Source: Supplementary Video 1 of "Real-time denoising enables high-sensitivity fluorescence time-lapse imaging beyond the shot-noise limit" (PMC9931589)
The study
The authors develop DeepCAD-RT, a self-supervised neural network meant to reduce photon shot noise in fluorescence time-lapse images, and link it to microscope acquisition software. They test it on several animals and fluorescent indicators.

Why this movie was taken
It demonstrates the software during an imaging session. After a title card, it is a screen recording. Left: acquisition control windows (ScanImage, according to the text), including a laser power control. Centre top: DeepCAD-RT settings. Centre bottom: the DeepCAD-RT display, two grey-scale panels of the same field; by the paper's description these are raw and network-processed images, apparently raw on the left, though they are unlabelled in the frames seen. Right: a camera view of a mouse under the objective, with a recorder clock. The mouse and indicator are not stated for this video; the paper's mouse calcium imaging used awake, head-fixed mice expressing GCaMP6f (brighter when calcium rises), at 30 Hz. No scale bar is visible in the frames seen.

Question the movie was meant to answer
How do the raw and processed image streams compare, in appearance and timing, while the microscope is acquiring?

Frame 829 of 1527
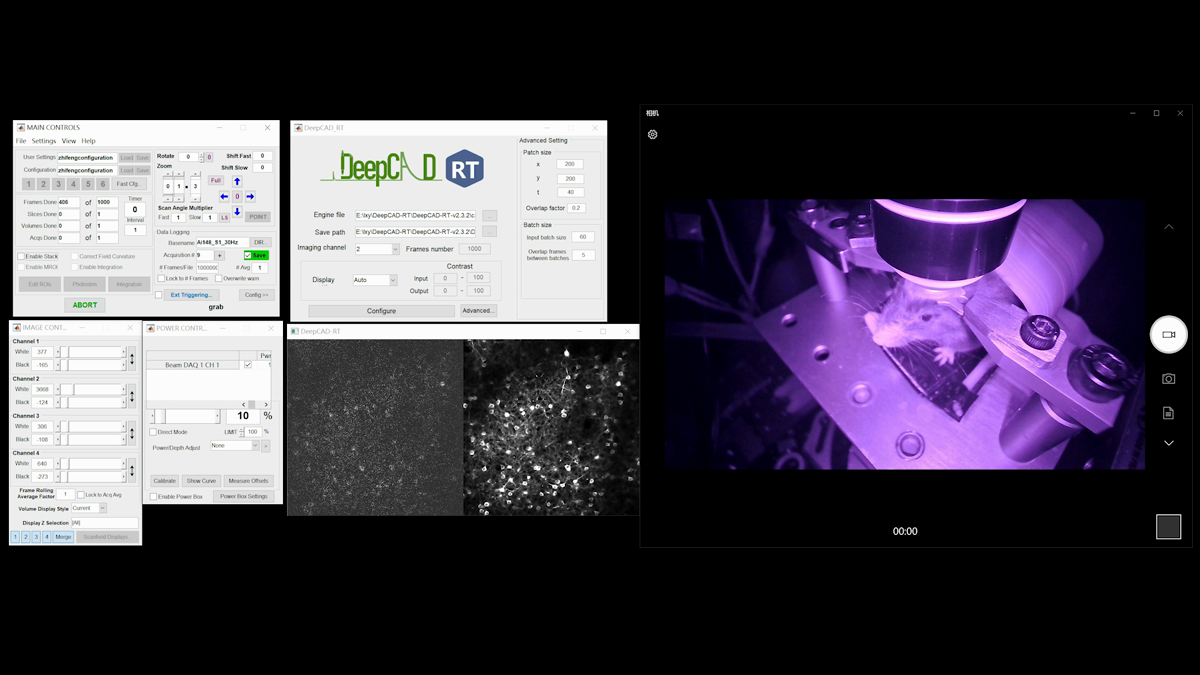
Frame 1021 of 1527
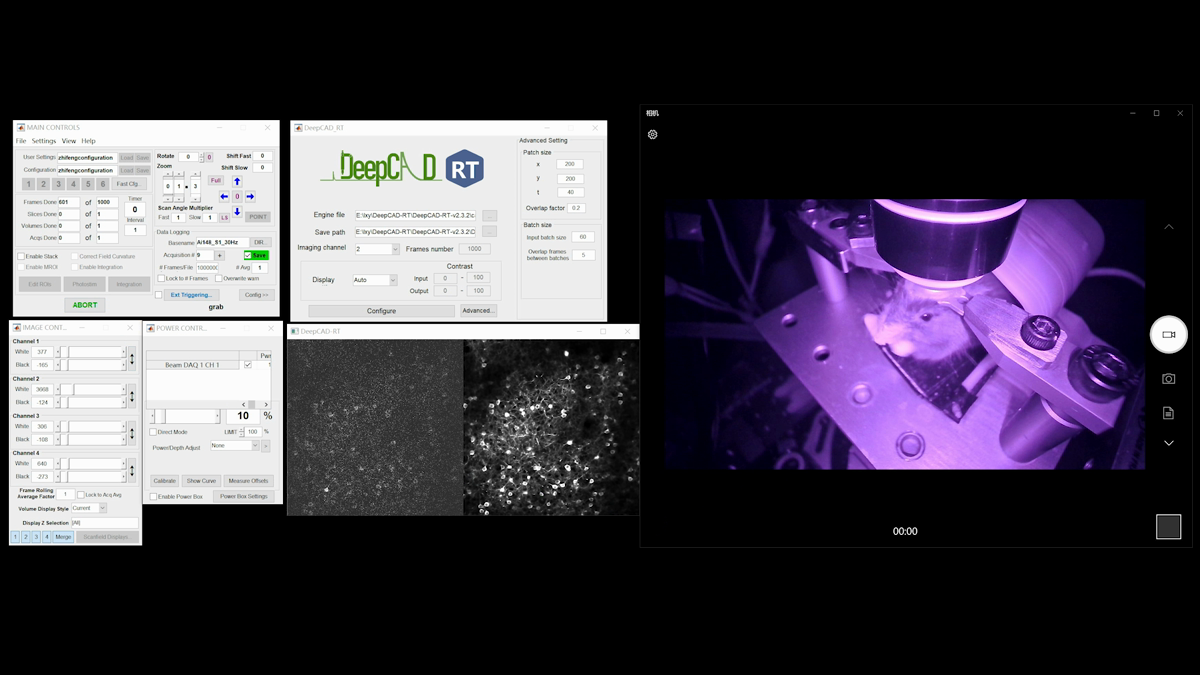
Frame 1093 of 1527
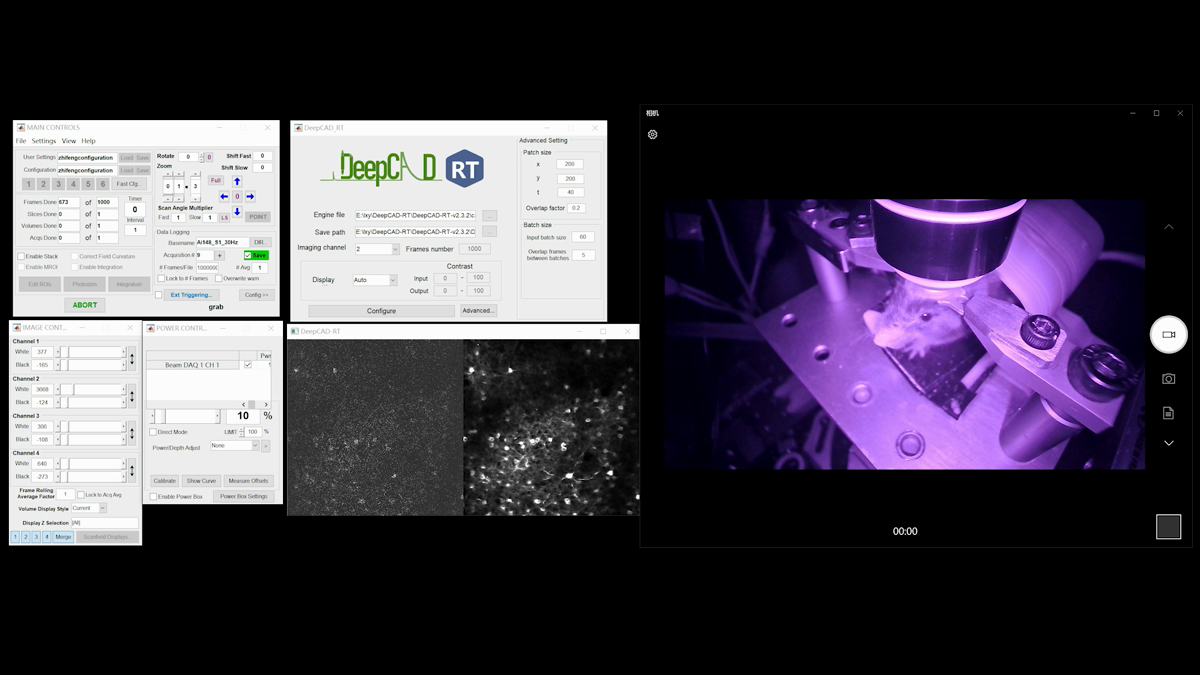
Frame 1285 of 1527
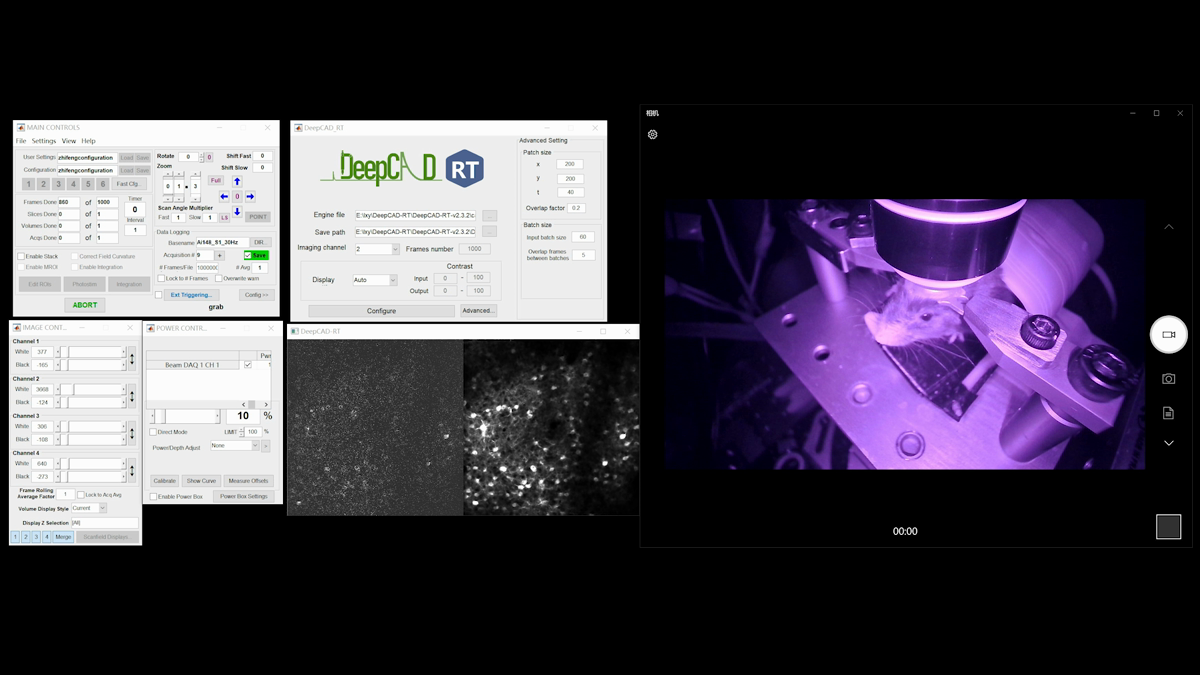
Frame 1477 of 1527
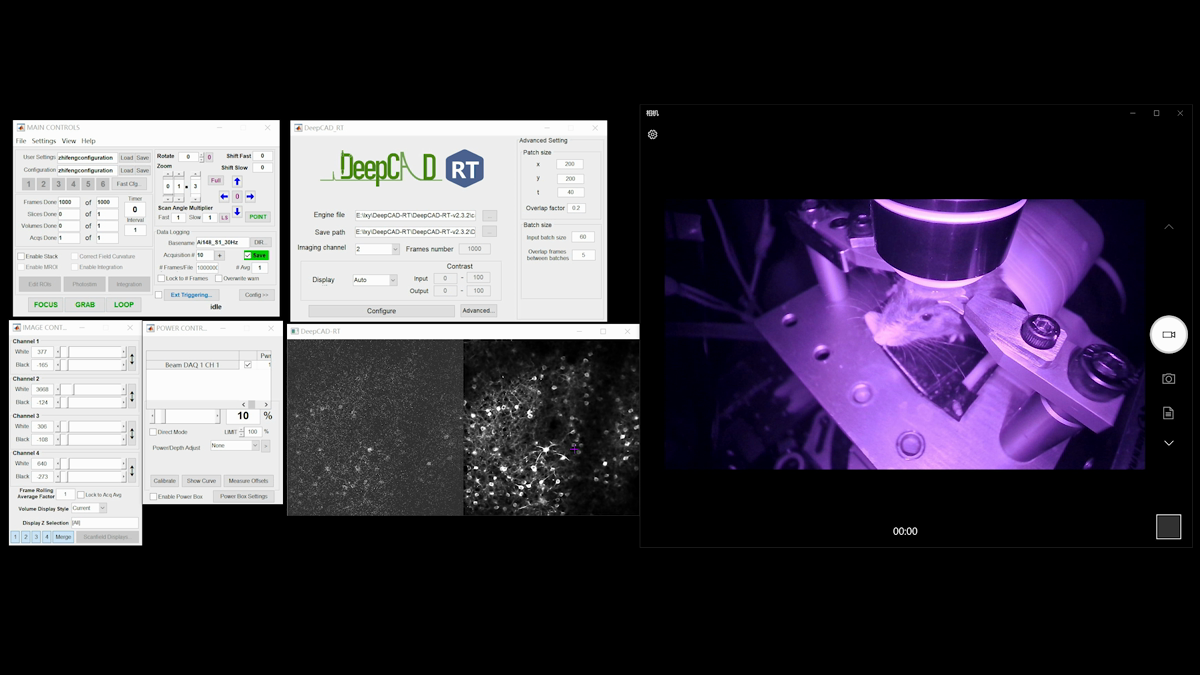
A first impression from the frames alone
After lag correction, the brightest raw soma flare in the sampled stills coincides with the paw held at the snout. Seen: in the raw close-ups this soma is faint to moderate at frames 1093 and 1136, very bright at 1179, and dim again at 1222 after the field has moved sideways. Between 1136 and 1179 it holds its place, so the rise is not produced by the field shift. Inference: subtracting the roughly five-second (about 150-frame) display lag puts the peak near movie frame 1029, when the mouse has its paw against its snout (1006, 1021 and 1049), and the fall near 1072, around when the paw leaves. Watched live, the flare would be wrongly matched to later behaviour. If 'S1' means somatosensory cortex, touch, paw movement or arousal could drive it. Cautions: it is one cell and one event, the stage also moved, and there is no long baseline because the cell had just entered the field.

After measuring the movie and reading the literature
One neuron flares around one face-grooming bout
Once the roughly five-second display delay is removed, one mouse brain cell's only seen flare starts during a face-grooming bout and peaks around its end, but other strongly flaring cells matched that bout no more often than chance, so a link to touch or movement is unproven.

First, the limits. A link between paw contact and this neuron would need many grooming bouts, a baseline for the cell, a known brain area and the saved raw file with synchronised video. The movie offers one cell, one flare and one bout. The tests possible on other cells do not help the claim: 1 of 10 other strongly flaring cells peaks during the bout, as chance predicts (0.99), and the rise in small flares is not significant (7 against 3.6, p=0.12).

What is seen is real. In the raw panel the soma rises from about 30 to 71, then about 121 grey levels above background, and falls to about 39. The tissue does not shift, its structure and mean brightness are unchanged during the rise, and blank tissue shows no comparable change. One neighbouring soma rises slightly and two do not. Some soma pixels saturate, so the four-fold rise is a minimum.

The delay is also real. The stage nudges the head holder four times in the camera view, and the raw panel jumps about 150-161 movie frames later. The acquisition counter agrees: 147 frames were done when the display started. The paper's batch schedule explains this.

After correction, the first rise falls at frames 996-1007, while the paw is brushing the snout. The brightest part fits less well. Of its five brightest frames, between one and four show contact, depending on which measured lag is used, and brightness correlates with contact at only 0.04-0.39. The best match needs a further delay of about one second. Indicator kinetics might account for some of that, but this was not tested. The first reader's behaviour reading also needs correction: the paw is not at the snout at 1029-1030 or 1049, and it had left by 1042.

Cause is therefore untested. Movement, arousal, touch and coincidence all remain; I put a broad link to the episode at about even, and a touch-specific response much lower. The cell's usable record is 31 frames, 26 of them after movement began, so overlap with the bout is cheap. 'S1' in the file name may be a session label.

The source text and the two figures of this setup do not report the event. Changes in cortical activity around grooming are already published in rats. What remains is an ordinary example, and a practical caution: these live panels run about five seconds behind the behaviour camera.

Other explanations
1. Spontaneous calcium transient unrelated to grooming, about 42%. For: other strong flares are distributed as chance predicts (1 of 10 in the bout, 0.99 expected), several in quiet periods; a quarter of the cell's usable frames are in the contact window. Against: the first rise falls within contact at all measured lags. The data do not decide between this and the preferred reading.

2. Brain or focal-plane movement, about 6%. For: the head-holder bolt registration wobbles at about 970-985, and the stage moves at 1028-1040, within the plateau; one neighbouring soma also rises slightly, 15.7 to 25.5. Against: no field shift during the rise; tissue structure correlation is 0.543 +/- 0.060 before and 0.577 +/- 0.013 during the rise, with mean brightness 60.9 and 60.0; two other neighbours do not rise. Axial position itself was not measured.

3. Display rescaling or denoiser artefact, about 2%. Against: raw background and percentiles are stable. The processed panel ghosts the soma into three copies at 1180, but the raw panel does not.

4. Touch-specific somatosensory response, about 7%, included in the preferred 50%. For: contact precedes the first rise. Against: brightness is poorly matched to contact at the measured lag (r=0.04-0.39). Area not stated: 'S1' in the basename 'Ai148_S1_30Hz' may be an area or a session label.

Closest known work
Nearest, PMC11209674 (opened by keyword passages): rat self-grooming, motor cortex and striatum units; 30.8% of cells modulated around grooming onset or end, and activity also varied with grooming phase. Same: cortical cell activity around grooming. Differs: rats, electrophysiology, many bouts, motor areas. What this movie adds as new is one uncontrolled event in one mouse cell, so essentially nothing beyond an example.
- PMC10774130 Facemap (opened by passages): orofacial behaviour predicts cortical population activity; its introduction cites different neurons being explained by whisking, sniffing and grooming. The paw keypoint was not analysed.
- PMC11136495 (opened by passages): mesoscale two-photon activity often related to movement and arousal; grooming appears only as a tracking difficulty in the passages read.
- PMC9974100 (opened by passages): S1 synchrony in an orofacial pain model; grooming scored in a separate test.
- PMC10097678 (abstract excerpt only): forelimb proprioception in mouse somatosensory cortex.

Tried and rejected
- Phase correlation of processed frames missed the steps; replaced by band-passed cross-correlation.
- The first population trace showed a false drop at 925-1085 caused by black rows below the panel; corrected in a check.
- In a check an apparent cluster of 8 of 35 onsets appeared in acquisition 958-1000. With local background and uniform resampling, in a different window (958-1030), the excess was not significant (p=0.12 to 0.65 over thresholds).
- Timing from the processed panel was rejected: it shows steps early and ghosted.
- My earlier statement that the brightness closely matches the strokes was withdrawn after the lag scan.

